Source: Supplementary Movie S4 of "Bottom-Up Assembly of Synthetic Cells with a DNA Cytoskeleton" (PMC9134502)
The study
The authors build artificial cytoskeleton mimics from DNA tiles (five short DNA strands per tile) that are designed to polymerise into hollow filaments, and test them on membranes and inside giant lipid vesicles used as synthetic cell models. No living cells are involved.

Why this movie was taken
It is a test on a flat membrane, made before linking filaments to the inside of vesicles. A supported lipid bilayer (DOPC/DOPG) on a glass coverslip was incubated with cholesterol-tagged DNA, which serves as a membrane anchor. Single-tile DNA filaments (5 nM) carrying a complementary single-stranded overhang were then added in buffer with 10 mM MgCl2. Confocal imaging at room temperature. Filaments are labelled with Cy3 (orange in the paper's figure); the bilayer lipids carry Atto488 (green in the figure). Whether both channels are displayed in the movie is not stated, nor are the frame interval, duration or scale. The file opens with a text title card.

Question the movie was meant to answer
What do the DNA filaments look like when linked to the membrane, and what, if anything, happens to their position, shape and length over time?

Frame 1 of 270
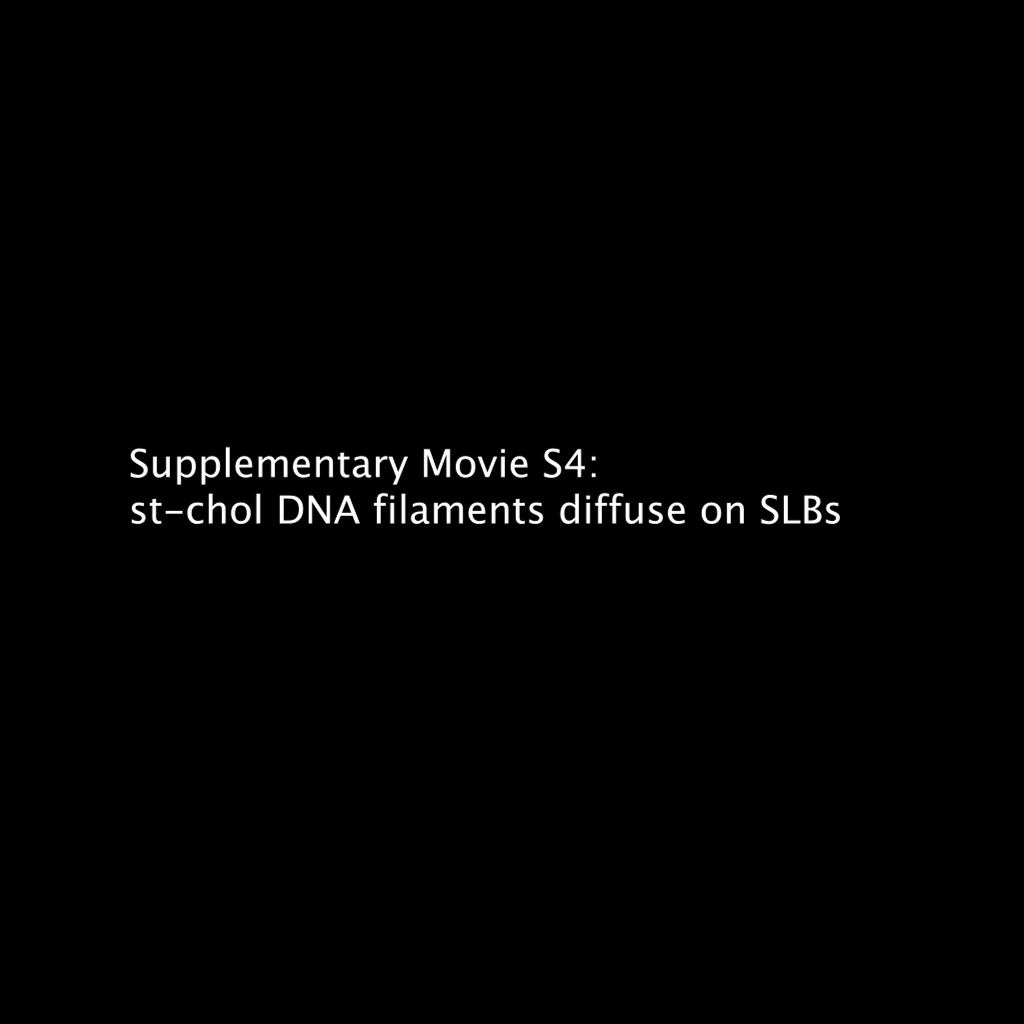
The system is a minimal, cell-free cytoskeleton-membrane interface. Short DNA strands hybridise into tiles, and the tiles join through sticky ends into hollow filaments that carry Cy3 and single-stranded overhangs. The overhangs pair with complementary DNA whose cholesterol tail sits in the upper leaflet of a DOPC/DOPG bilayer on glass. Each filament should therefore be held by many anchors, yet each anchor floats in a fluid lipid sheet, so attachment need not mean immobility. Because DOPG and DNA are both negatively charged, base pairing rather than charge should do most of the holding, although 10 mM magnesium stabilises the DNA and could also bridge it to the lipids.

No motor or nucleotide fuel is present, so any movement should be thermal: sliding, rotation and bending, probably confined to the membrane plane. Fluid anchors would let filaments wander while staying in focus; binding to glass through bilayer defects would pin them. Length could change by end-joining, breakage or tile exchange, and filaments crossing or leaving focus could mimic this.

The state of the filaments cannot be read yet, because this frame is only a title card. It says that cholesterol-linked single-tile filaments "diffuse" on the bilayer, which is the authors' conclusion, still to be tested against the images.

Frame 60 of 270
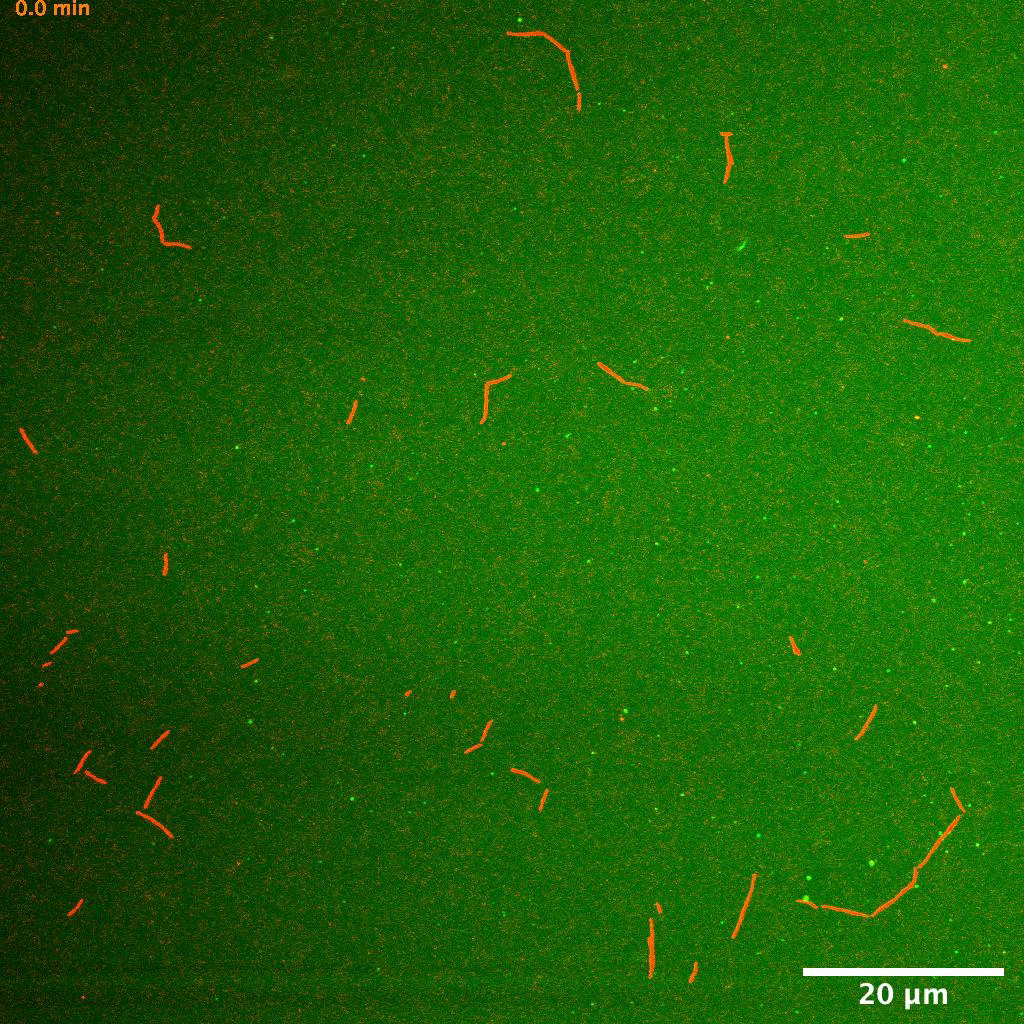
The filaments have already bound to the membrane when recording starts (clock 0.0 min). Each stays sharp along its whole length, as expected if many anchors hold it flat against the bilayer. The Atto488 lipid forms a continuous sheet with no obvious holes, so pinning to bare glass has no visible support at this resolution; its bright specks are probably attached vesicles or lipid clumps.

The filaments are sparse, unbundled and very uneven in length, mostly about 1-6 µm with one chain spanning over 20 µm. Tile nanotubes in other work are stiff over micrometres, and thermal bending should give smooth curves. Here, straight segments meet at sharp corners, and some neighbours line up across small gaps. Probably these mark weak joints or breaks where longer filaments buckled or snapped, perhaps during handling or landing, though end-to-end joining could look the same. Whether the pieces drift apart or move together should help separate these. One time point cannot yet test diffusion.

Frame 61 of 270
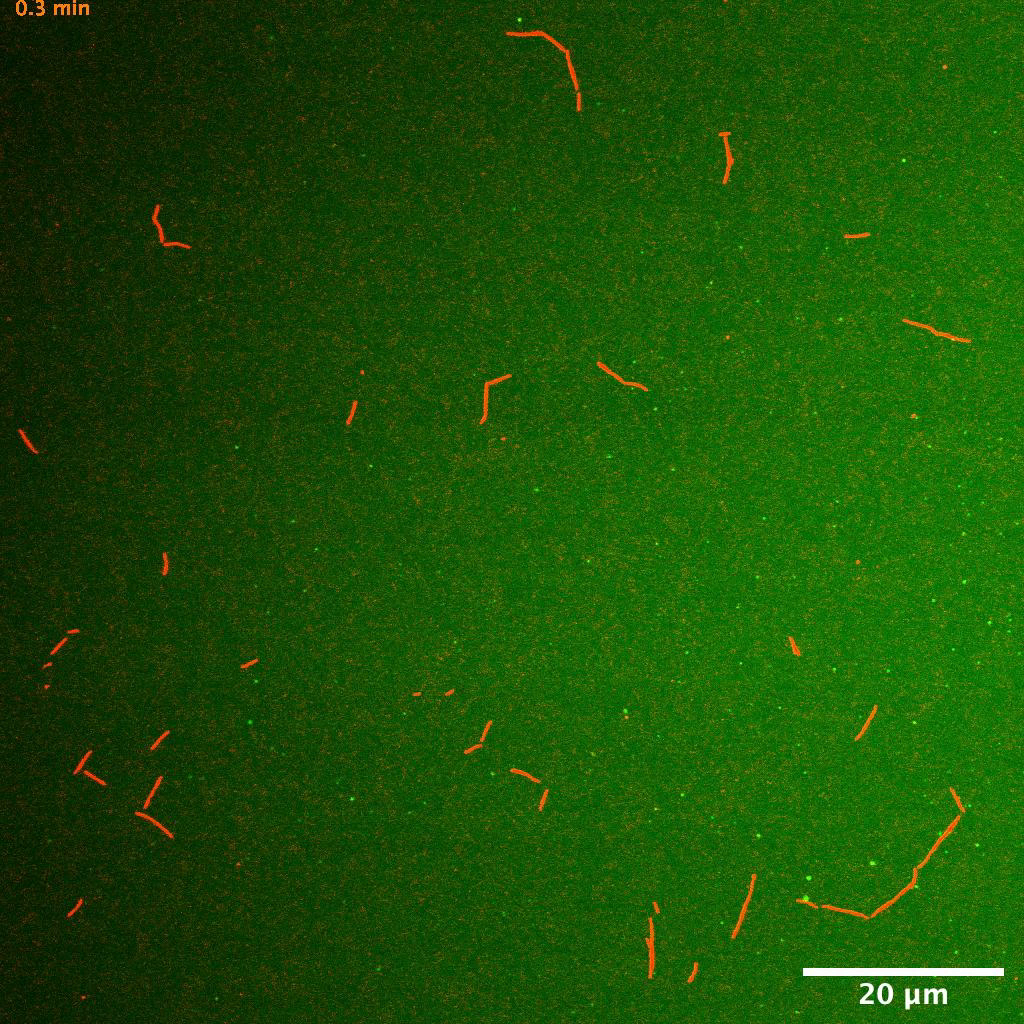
The shortest filaments are mobile on the bilayer, while the long ones barely shift within about 20 seconds (clock 0.3 min). Two fragments of roughly 1 µm or less, lying near each other, both turn by tens of degrees; one also slides about 1 µm and the other about half that. A Cy3 speck beside a short rod moves a similar distance. Their neighbours stay within about 0.2 µm, so stage drift or flow is unlikely, and thermal motion on fluid anchors fits.

The length dependence makes sense if each anchor adds drag: sliding friction should rise roughly with length, and rotational friction roughly with its cube. Occasional pinning, more likely on longer filaments, could give the same pattern. The mobile pieces remain sharp and similar in size, suggesting they stay membrane-bound without clear growth or loss. The aligned pieces and sharp corners hold their arrangement, so whether those gaps are breaks remains open.

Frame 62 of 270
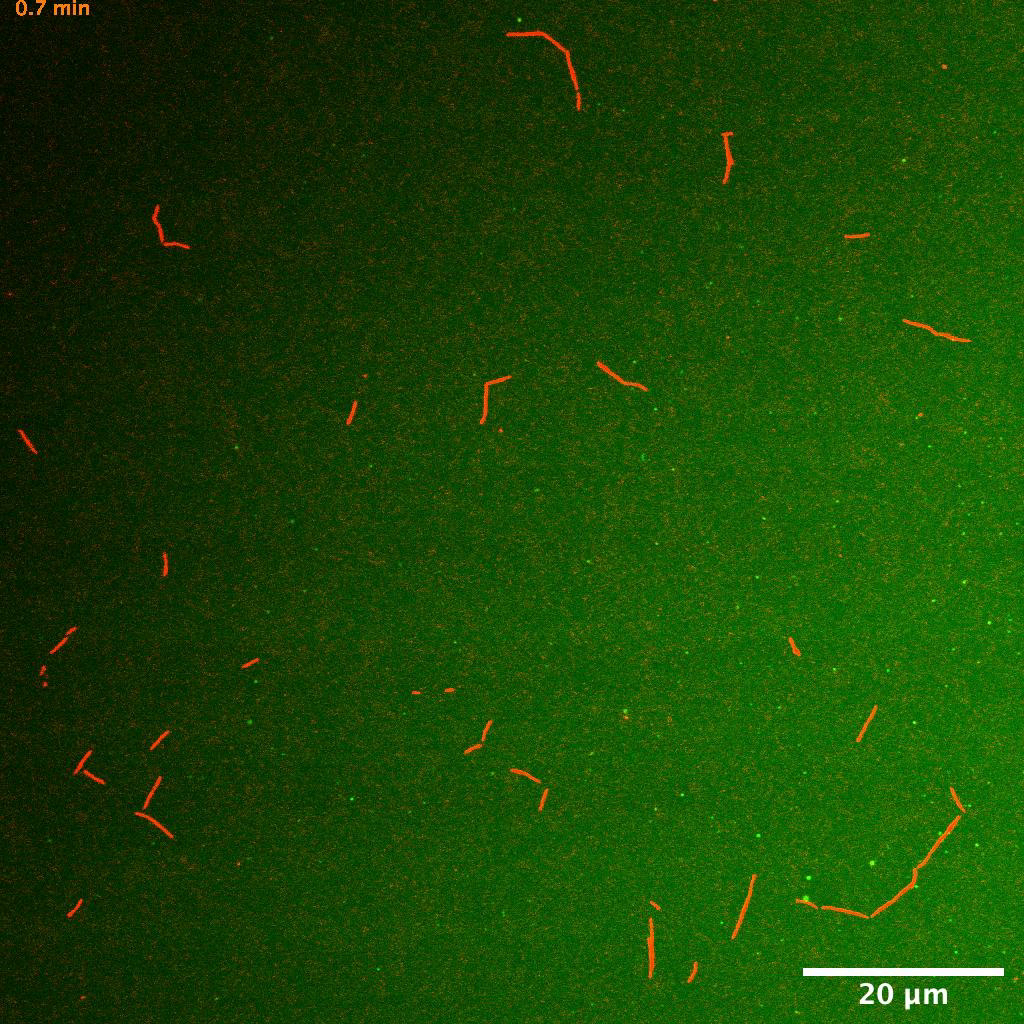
The shortest filaments keep jiggling on the membrane while the longer ones stay almost in place, so the length-dependent mobility persists for a second interval (clock 0.7 min). The two sub-micrometre fragments near each other turn again but travel little, and small Cy3 specks shift by roughly 0.5-1 µm. These moves share no common direction, which favours thermal motion over flow.

Short pieces also rotate independently of longer filaments beside them. One above a roughly 6 µm filament swings by about 30 degrees, and another swings into closer alignment with its neighbour, while both neighbours hold still. This supports real breaks, or very loose hinges, at those gaps rather than continuous but dim filament. The pieces remain close, so full separation is not shown. The sharp corners within longer filaments persist, and no clear growth, joining or loss appears.

The Atto488 lipid dims somewhat, probably from bleaching or a slight focus change; it need not mean membrane loss.

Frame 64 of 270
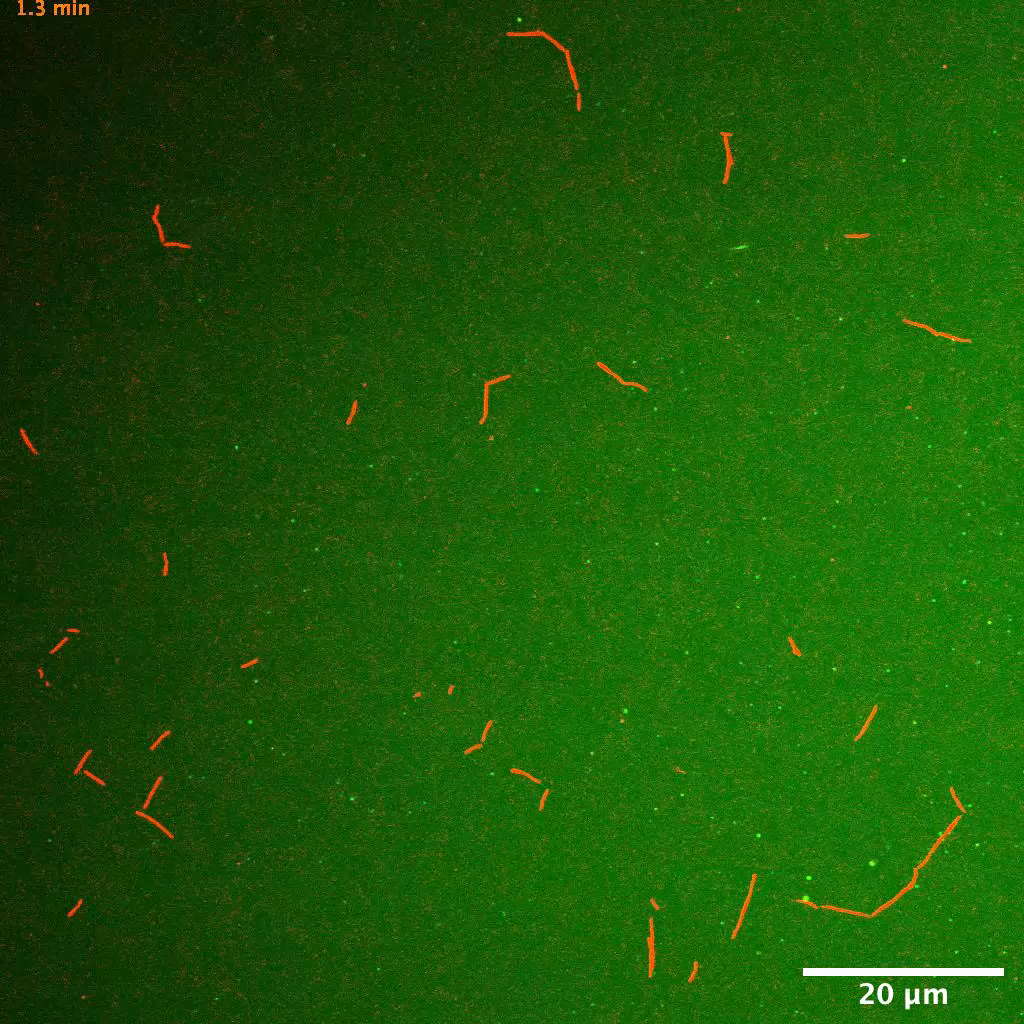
The shortest filaments keep turning while the rest hold position (clock 1.3 min), and their turns can now be seen to reverse. The fragment above the roughly 6 µm filament swings upright into line with it, then tilts back. The fragment that had lined up with its short neighbour now swings away by roughly 40 degrees. Reversals favour thermal rotation over steady flow, and the loss of alignment shows that the two pieces had not joined rigidly.

These fragments shift only a few tenths of a micrometre. For a rod near 1 µm, free diffusion would give turning of tens of degrees with about that much sliding, so pinning is not required, though a loose link to the neighbour could also keep them close. Small Cy3 specks travel about 1 µm, consistent with less drag.

Longer filaments keep their corners, with no clear growth or breakage. The Atto488 lipid signal has risen again, so bleaching is unlikely to explain the earlier dimming; focus or detection is likelier.

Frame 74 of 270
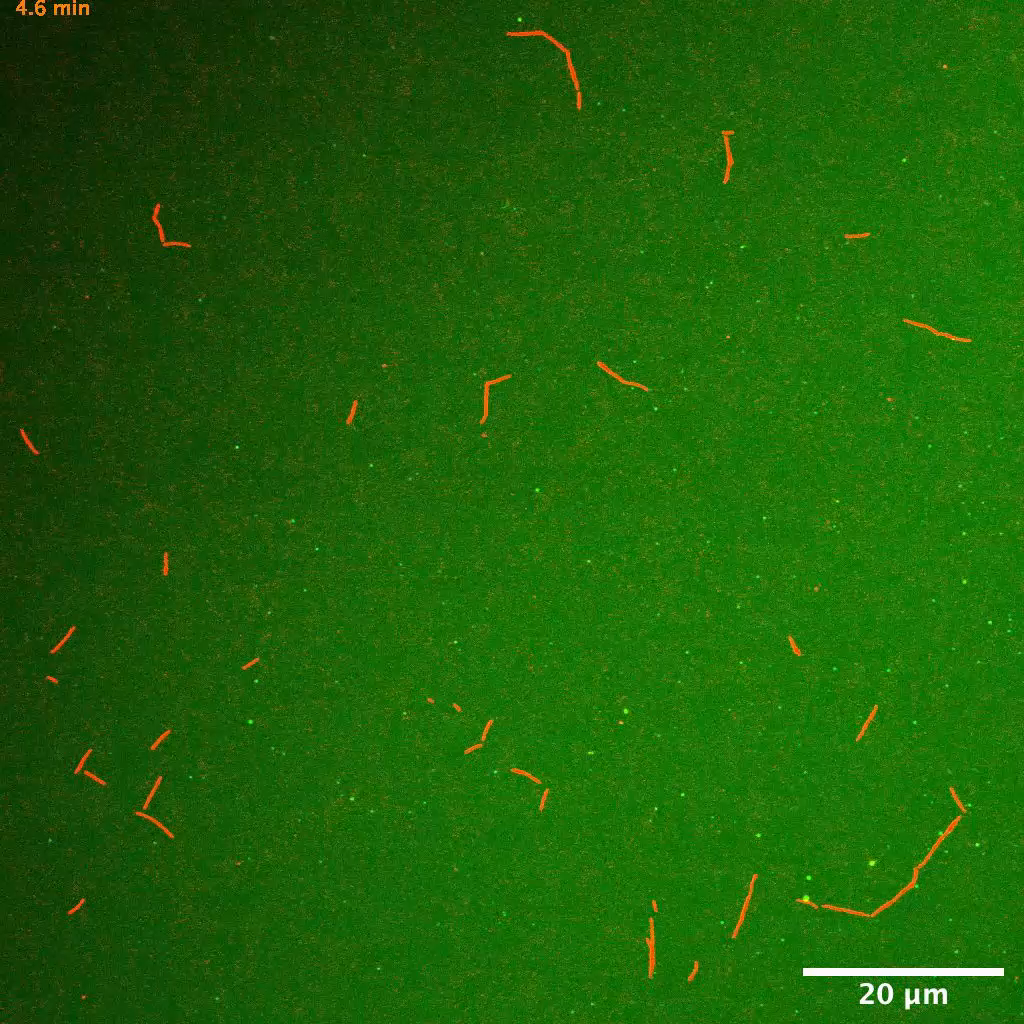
Thermal diffusion brings short pieces end to end on the membrane, and two pairs appear to join during these 3.3 minutes. A roughly 1 µm fragment that had swung out of line with a rod a little over 2 µm long falls into line with it at about 2.6 min; the gap closes, leaving one gently curved, unbroken piece of about 3.5 µm that holds for the remaining two minutes. Just beside it, another fragment and a Cy3 speck approach, touch at 1.7 min as a bent pair, and then straighten into a single rod by about 2.6 min. The lengths roughly add up in both cases, so sticky-end joining is plausible. The first pair has aligned before and parted, so a lasting bond is still unproven.

The two mobile sub-micrometre fragments drift about 1.5-2 µm, so they are not permanently pinned. The fragment beside the roughly 6 µm filament does the opposite: it stops turning and sliding by about 3 min, as if an anchor had stuck. Longer filaments keep their place and corners.

A short Atto488-lipid strand bends and shrinks to a spot at a fixed place; it is probably a tethered lipid tubule moving in and out of focus.

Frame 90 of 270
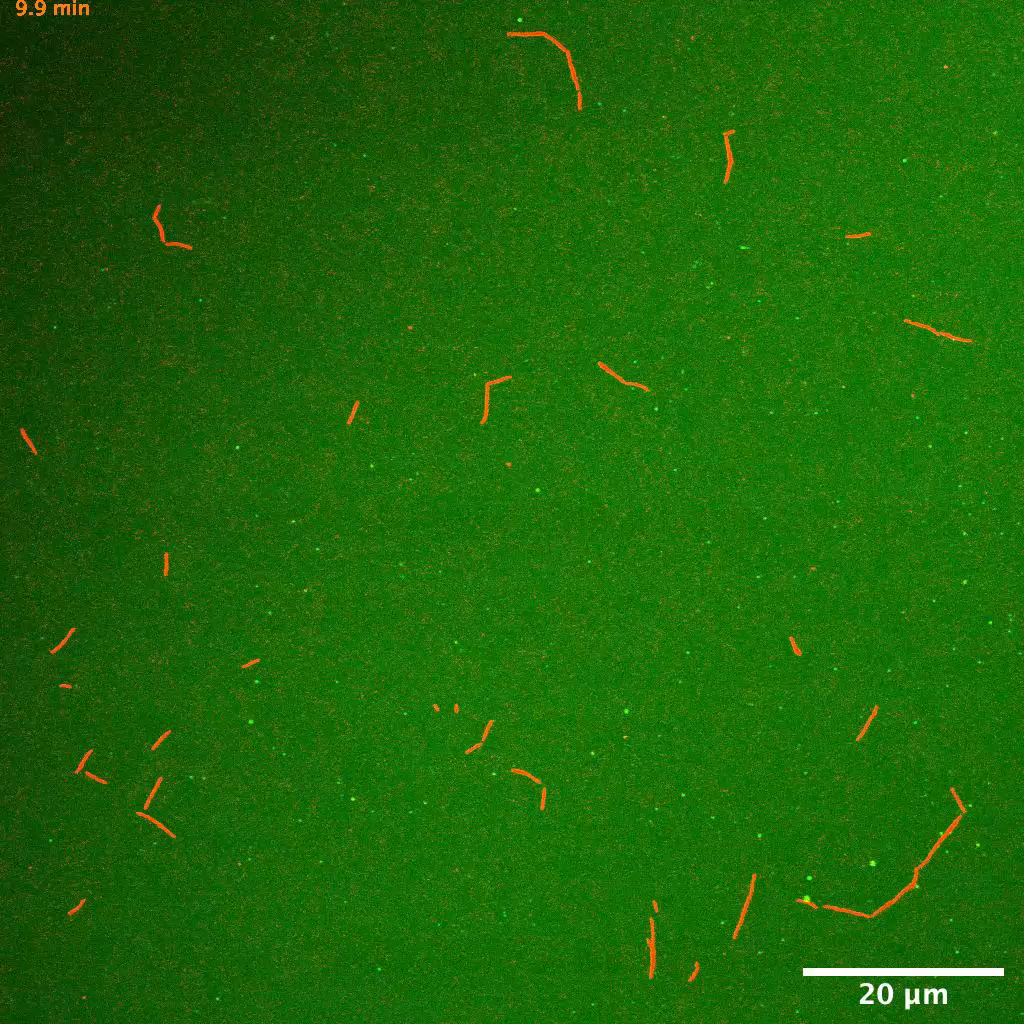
Mobility remains restricted to the smallest pieces, and over these 5.3 minutes (clock 9.9 min) the stillness of the others becomes informative. The two sub-micrometre fragments keep turning and shift by up to about 1 µm, and the short rod that formed by joining slides about 1.4 µm and rotates. Yet rods of only 2-3 µm, as well as the long chain, stay within about 0.2 µm.

If drag simply rose with length, a 2 µm rod should still wander roughly 0.6-0.9 µm in this time, so drag alone looks insufficient. The fragment beside the 6 µm filament makes the case more directly: it is about as long as the mobile short rod and turned freely at first, but now stays within about 0.1 µm. Some anchors are probably held, perhaps by bilayer defects touching the glass, magnesium bridging or poorly mobile lipid patches, and a longer filament is more likely to meet one.

Two nearly fixed rods of about 2 µm, whose ends lay a few tenths of a micrometre apart, meet at about 6 min and stay in contact at an angle. End contact between held rods can therefore make a corner without any break. The 3.5 µm piece remains whole, which strengthens the case for joining.

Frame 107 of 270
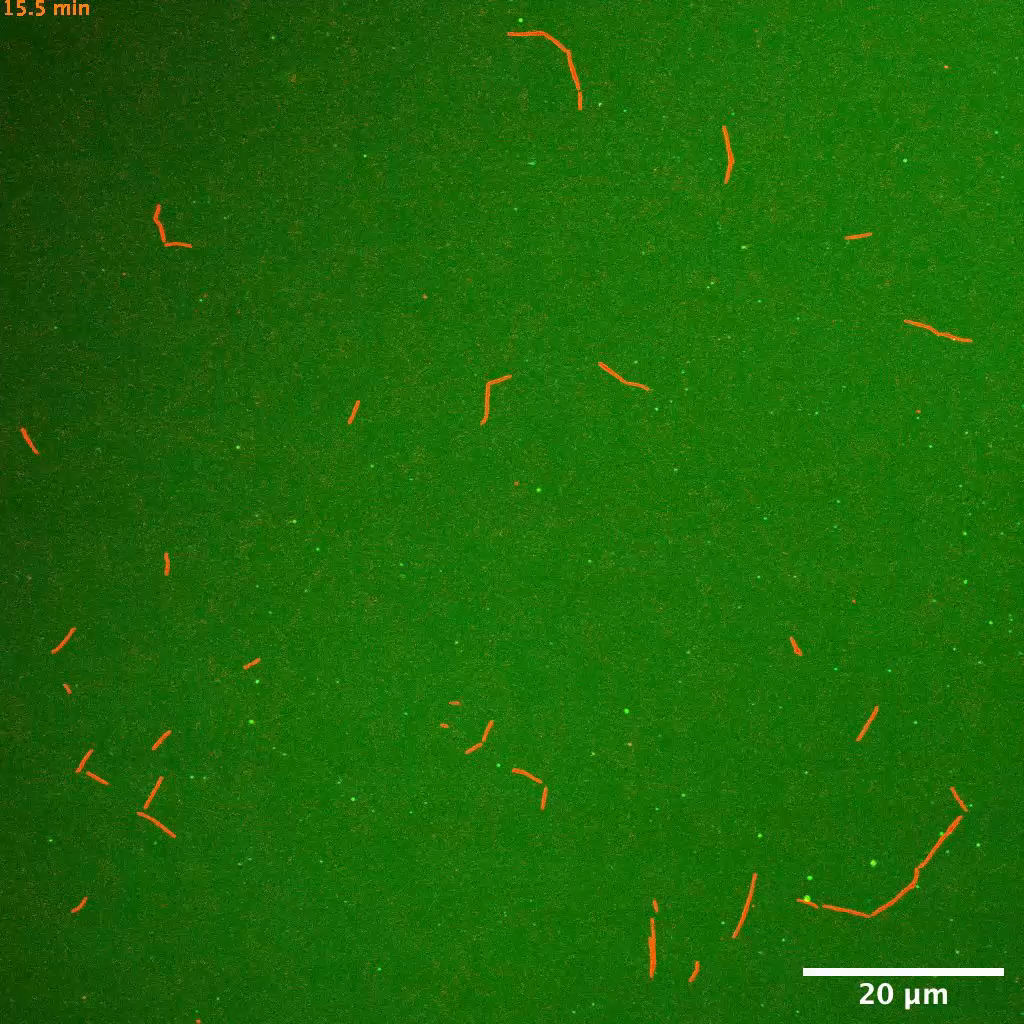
Thermal motion lets another loose piece find a filament end over these 5.6 minutes (clock 15.5 min), and this looks like a further joining. A Cy3 segment of about 1 µm had lain across the tip of a bent filament about 5 µm long, like the bar of a T, sliding a little to either side. It lifts off at about 12.2 min, leaving a gap of roughly 0.3 µm, so it is a separate fragment rather than a hinged end. It then turns through most of a right angle, meets the tip end-on at about 14.2 min and forms one continuous filament about 6 µm long, while the shaft stays put. Sticky-end pairing would explain why contact lasts once the ends align, whereas the earlier crosswise contact did not bind them firmly. End-to-end joining of tile nanotubes has been seen directly in solution [PMC5645730].

One sub-micrometre fragment moves about 2 µm and the other about 0.5 µm without joining, and the short rod turns roughly 50 degrees almost in place. Longer filaments remain fixed, consistent with partial pinning, and the 3.5 µm piece is still whole.

An Atto488-lipid strand lengthens and shrinks about one spot, as expected of a tethered tubule.

